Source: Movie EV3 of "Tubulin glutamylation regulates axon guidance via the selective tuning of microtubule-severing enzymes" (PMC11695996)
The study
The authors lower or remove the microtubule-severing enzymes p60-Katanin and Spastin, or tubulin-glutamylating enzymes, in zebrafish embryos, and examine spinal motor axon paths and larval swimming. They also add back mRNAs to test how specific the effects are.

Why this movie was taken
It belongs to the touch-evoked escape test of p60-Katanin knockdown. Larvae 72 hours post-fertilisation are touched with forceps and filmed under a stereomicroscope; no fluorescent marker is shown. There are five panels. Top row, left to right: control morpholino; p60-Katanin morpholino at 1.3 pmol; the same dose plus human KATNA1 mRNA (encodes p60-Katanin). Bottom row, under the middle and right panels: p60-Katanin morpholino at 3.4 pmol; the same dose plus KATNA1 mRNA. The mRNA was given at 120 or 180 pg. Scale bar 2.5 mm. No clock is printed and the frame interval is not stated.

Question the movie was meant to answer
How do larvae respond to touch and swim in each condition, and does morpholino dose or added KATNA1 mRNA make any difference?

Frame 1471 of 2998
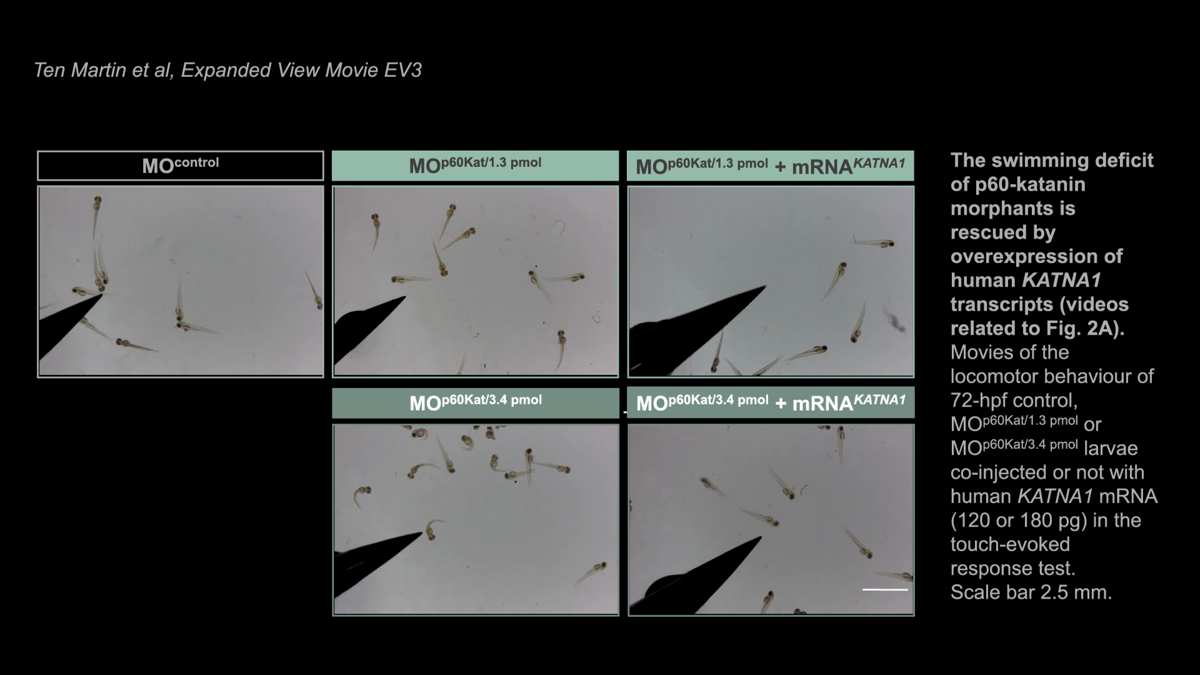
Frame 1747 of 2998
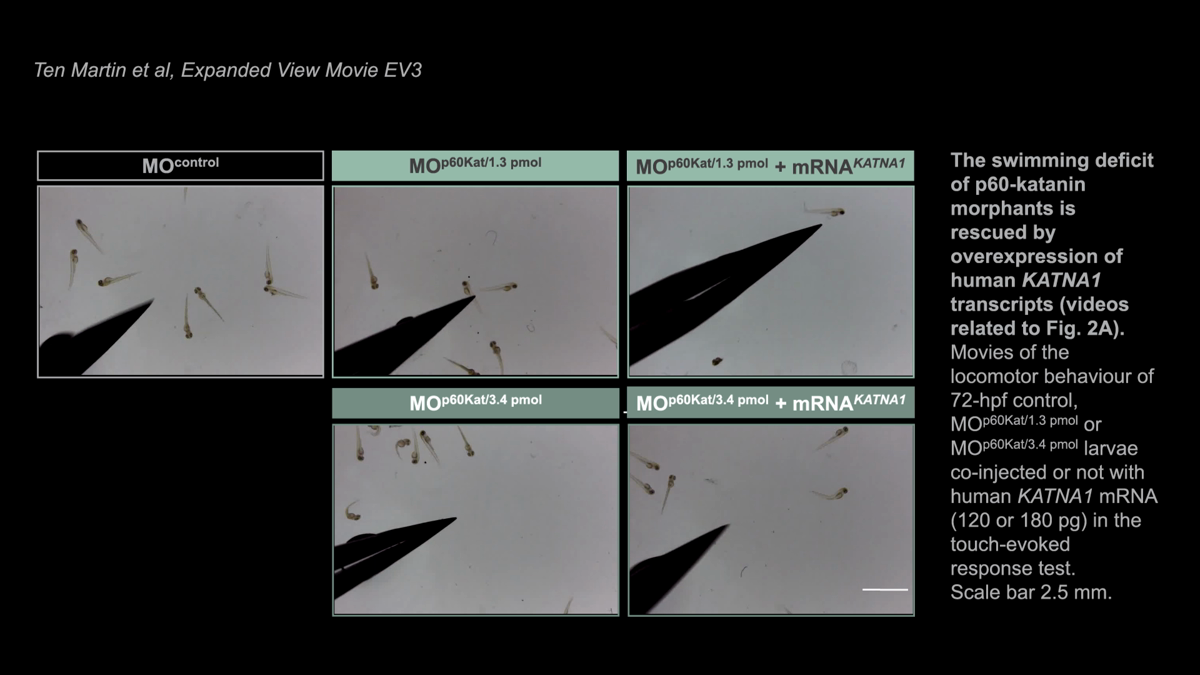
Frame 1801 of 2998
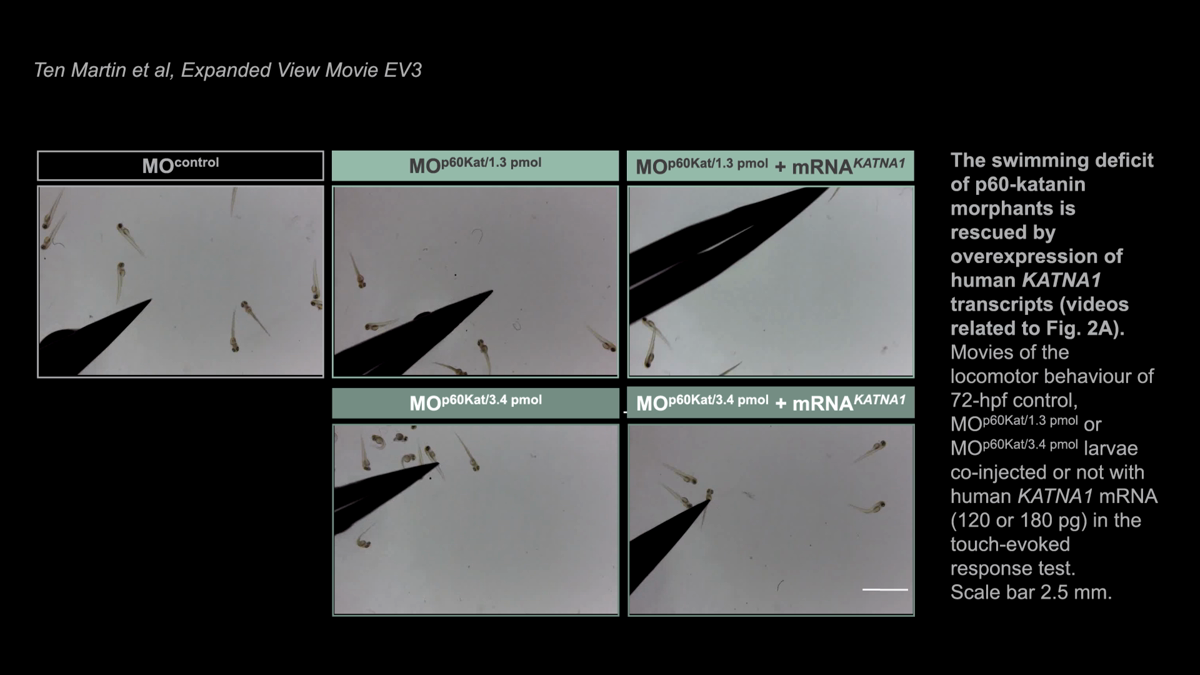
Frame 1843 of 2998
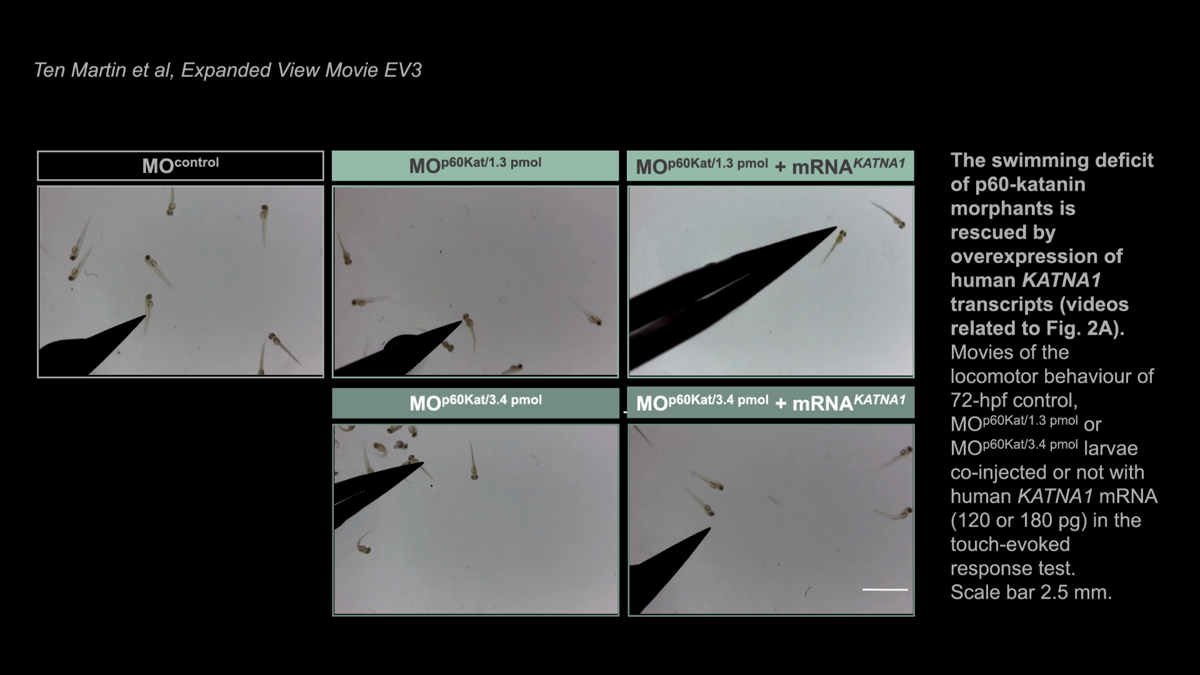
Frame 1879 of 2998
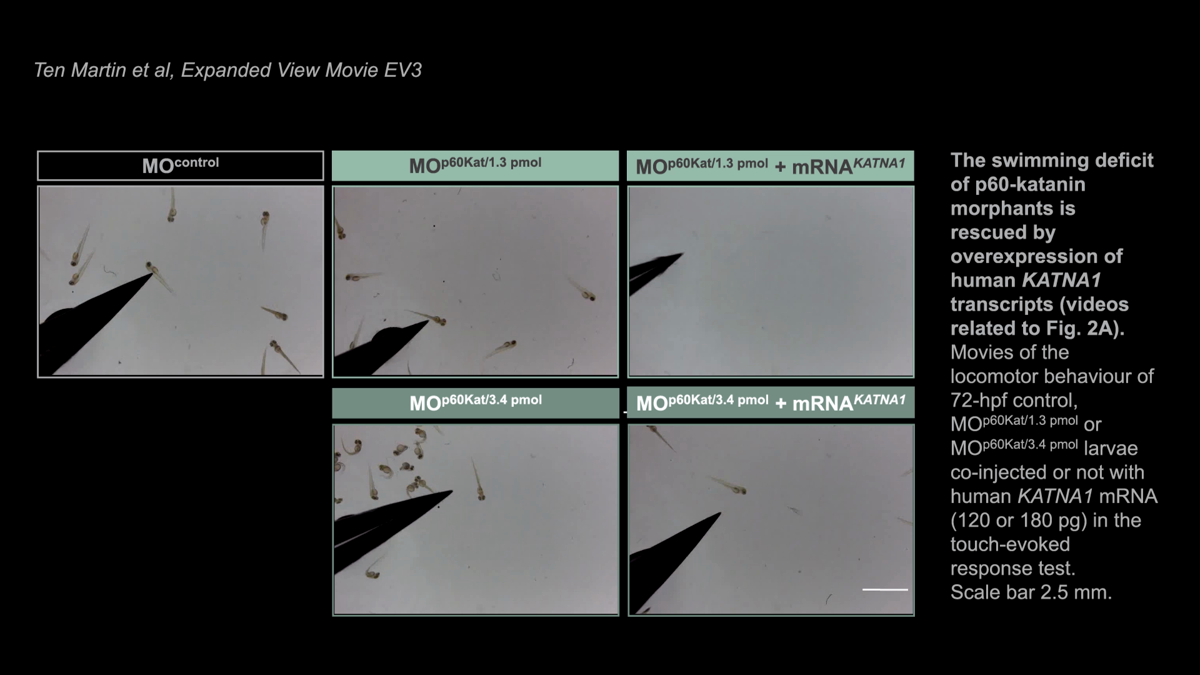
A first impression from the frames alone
Touched curled morphants beat for 50 to 95 frames, several times longer than a control needs to leave, yet gain less than a body length. Seen: curled larvae change heading or blur over about 1151-1246, 1381-1441 and 2601-2721, sometimes after the forceps have withdrawn, and end still curled on almost the same spot. Still-bent examples are in view at 1455-1471 and 2652. Controls usually leave or resettle within about ten frames. The rhythm generator and muscle therefore run, and the bout seems to fail to stop, which weak drive alone does not explain. Established: larval zebrafish move from long burst swimming at about 2 days to short beat-and-glide bouts later. Inference: morphants may keep an immature bout pattern, lack the motion feedback that ends a bout, or stay irritated. The background speaks of motor axon paths and swimming, not of bout termination.

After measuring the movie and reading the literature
Curled katanin-depleted larvae spin long on the spot
Six of eight touched, curled zebrafish larvae with lowered katanin kept turning on nearly the same spot for 45 to 95 video frames, while all six straight low-dose siblings and all seven controls that came to rest in view stopped within about 15; whether the curl or the knockdown lengthens the bout was not tested.

What could not be tested comes first: no curled larvae with normal katanin, no paralysed recordings, and a view so small that most controls leave while still swimming. Within the high dose alone, curled and straight larvae do not differ (5 of 7 against 1 of 3 long bouts, p = 0.5).

The observation itself holds. A touched zebrafish larva normally bends, swims off and stops. Of eight curled knockdown larvae that I could follow, six turned round and round for 45 to 95 frames and ended within about one body length of the start. Afterwards their heading and outline are fixed, so this is not noise. Two of eight stopped within about 15 frames. In larvae C, D and E the forceps were far away for most of the bout; in A, B and G the tip came back to within 1 to 5 pixels, so a second touch is possible there.

By comparison, six of six straight low-dose siblings and seven of seven controls that came to rest in view stopped within 5 to 15 frames. Choosing larvae that stop in view favours short bouts, and one control was still swimming after 20 to 25 frames. One straight high-dose larva may have swum for about 130 frames, if it is the same animal throughout.

Seen: rhythm and muscle work, and curled larvae spin in place. Inferred: the fixed curl turns beating into rotation and keeps the whole bout in view. Untested: why the bout is long. Failure to end it is possible, but every bout followed to its end does stop, and straight low-dose larvae stop promptly.

The paper reports curved tails and lower speed and distance. Its Figure 2 plots short many-dot tracks at high dose and curved many-dot tracks in mutants; Figure 8 shows long, many-dot tracks after spastin knockdown too, so the pattern is not special to katanin. Figure EV2 shows that roughly a quarter of mutants are curved. Spinning and bout length are not discussed in what I read. In review, the authors said that straight and curled larvae were pooled and that curl does not explain the deficit; this movie suggests scoring the shapes separately, without overturning that point.

The nearest opened paper has curved, manganese-treated larvae that circle with long motor bursts (PMC4213728). What remains new is the spinning of curled katanin-depleted larvae: a new case of a known kind. High-speed video of straight and curled siblings in a larger dish, and recordings from paralysed larvae, would decide the cause.

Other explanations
1. Real prolongation of the bout by strong katanin loss (immature pattern, lost stop signal). For: C, D and E continue untouched; 1 of 3 straight 3.4 pmol larvae may be long; no curled/straight difference within that dose (p = 0.5). Against: 0 of 6 straight 1.3 pmol larvae long; 2 of 8 curled short; every bout followed to its end does stop. About 20%.
2. Impaired bend or balance sensing in curled larvae. For: curved, manganese-treated larvae circle with long motor bursts (PMC4213728). Against: not measured here; loss of Pkd2l1 bend sensing gave a specific fall in tail-beat frequency (PMC4786674). About 15%, overlaps with 1.
3. Retouch by forceps or water. Cannot be excluded for A, B and G (contact distance 1-5 px mid-bout); rejected as contact for C, D, E. Main cause of all: about 10%.
4. Video artefact. Neighbours are still and sharp while the touched larva blurs; C, D and E hold after camera correction. Under 3%.

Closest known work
Nearest, opened: PMC4213728 (passages). Manganese-treated larvae have curved spines, circle spontaneously and when tapped, with long-duration motor bursts and tail bends. Same: curved body, evoked circling, long motor activity. Differs: toxin, neuromast defect, recordings made. What is left as new: spinning on the spot and its length in curled katanin morphants, 6 of 8 scored.
PMC4786674 (opened, passages): pkd2l1 mutants, lower tail-beat frequency in escapes; no spinning.
PMC6141775 (opened, passages): spastin morphants, curved tail, lower speed and distance in the same touch test; no spinning in the passages read.
PMC7029186 and PMC9464966: abstract openings only; burst to beat-and-glide transition, and a katnb1 scoliosis model.

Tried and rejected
Automatic mover linking is not used: its horizontal registration stuck near 0 (seen), it flagged sharp, drifting larvae (refuted) and missed part of D. Displacements were redone with borders, forceps and the focal larva masked, which now gives C and D too. My earlier claim that the forceps were clear of A was wrong and is withdrawn. Frame-difference traces show no long frozen runs. Crowded curled larvae that also seem to blur (for example 476-516) were left uncounted, as were touched larvae that did not move. Frames were not converted to seconds. The identity of the straight larvae in 1601-1736 is unproven.

